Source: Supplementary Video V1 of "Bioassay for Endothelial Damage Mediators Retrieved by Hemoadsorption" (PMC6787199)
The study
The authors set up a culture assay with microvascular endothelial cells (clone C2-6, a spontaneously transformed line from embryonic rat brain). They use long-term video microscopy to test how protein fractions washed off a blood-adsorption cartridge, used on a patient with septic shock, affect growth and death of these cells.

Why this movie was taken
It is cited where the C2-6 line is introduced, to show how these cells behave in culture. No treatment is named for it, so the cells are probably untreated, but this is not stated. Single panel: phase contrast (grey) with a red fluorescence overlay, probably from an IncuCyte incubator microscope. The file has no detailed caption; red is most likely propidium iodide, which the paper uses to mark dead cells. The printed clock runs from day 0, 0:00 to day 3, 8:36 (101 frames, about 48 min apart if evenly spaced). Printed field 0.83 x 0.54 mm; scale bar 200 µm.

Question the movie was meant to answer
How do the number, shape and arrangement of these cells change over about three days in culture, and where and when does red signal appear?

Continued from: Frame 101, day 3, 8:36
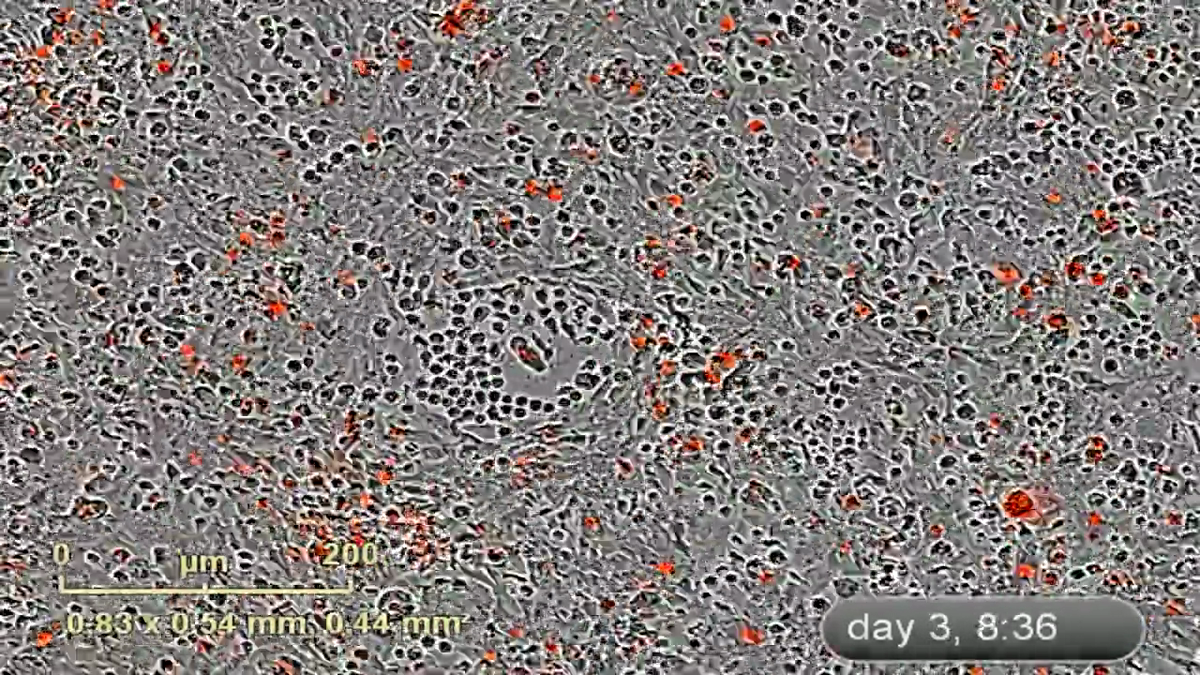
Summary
Transformed brain endothelial cells anchor, crawl, divide and pack together while living cells move and probably clear their dead. At day 0, 0:00 sparse spindle and polygonal cells share the substrate with many compact bodies, some already labelled. Migration and flattening join the spread cells into patches by 6:00–7:30. Between 9:00 and 10:30 many loose bodies, labelled and unlabelled, vanish, perhaps through a medium change. Round cells are replaced by touching pairs at 2:15, 9:00 and, most clearly, 11:15, though each split falls between frames. A local burst of large round cells at 19:15 gives way to smaller rounds and flat cells by day 1, 0:30. The sheet is then nearly confluent, yet rounding spreads more widely by day 1, 9:30–10:15 and packing continues, suggesting weak contact restraint. Narrow cells align in the crowd, and compact unlabelled cells fill the pale zone from about day 2, 12:36. Labelled area falls to about a third of its starting value by day 1, 18:30–23:00, then climbs through day 2 almost threefold, back to roughly the starting level. One cell dies visibly at day 2, 23:36.

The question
The movie answers this partly. Number and arrangement are clear qualitatively: sparse, separate cells (day 0, 0:00) become patches (7:30), a sheet with gaps (15:30), a packed layer (day 1, 15:30) and a crowded culture with nests (day 3, 8:36). Shape shifts from spindles and polygons toward tightly packed narrow cells plus many compact round ones. Label is present from the start in compact bodies and clumps. Isolated labelled bodies are lost at 9:00–10:30, and the total declines until late day 1. It begins to rise again early on day 2, roughly doubles between day 2, 11:00 and 23:36 across the field, and then levels off. The clearest single new labelling is at lower right between day 2, 22:36 and 23:36. Growth and death rates remain unmeasured, because loss, overlap and debris transport confound counts; dye identity and treatment are unconfirmed.

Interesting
Living cells may engulf dead neighbours. The large granular cell carried a labelled spot for hours, including after the day 0 loss of loose bodies, and labelled masses moved and faded. Endothelial cells are known to engulf apoptotic cells (PMC5712531), and brain endothelial cells take up microspheres and fibrin clots in vitro (PMC7671188). Here I am fairly sure of transport, less of uptake. Confocal sections with a membrane dye, pH-sensitive dead-cell bait and blocked phagocytosis would test it.

The large granular cell rounded fully at day 1, 4:15 and respread as one cell within about 1.5 hours, which could mean failed division and polyploidy. The rounding is clear, the cause a guess, and its identity in the later pale zone uncertain. Live chromatin and tubulin markers, with DNA content measurement, would distinguish this from temporary loss of adhesion.

Compact, mostly unlabelled cells fill nests in the packed sheet by day 3, 8:36; in the pale zone they rise from about 30 at day 2, 11:00 to about 70. They could be a weakly adherent subpopulation, local clones or extruded living cells. The nests are clear; their origin is not. Sparse lineage labelling, caspase and proliferation reporters, and replating washed-off cells would separate these.

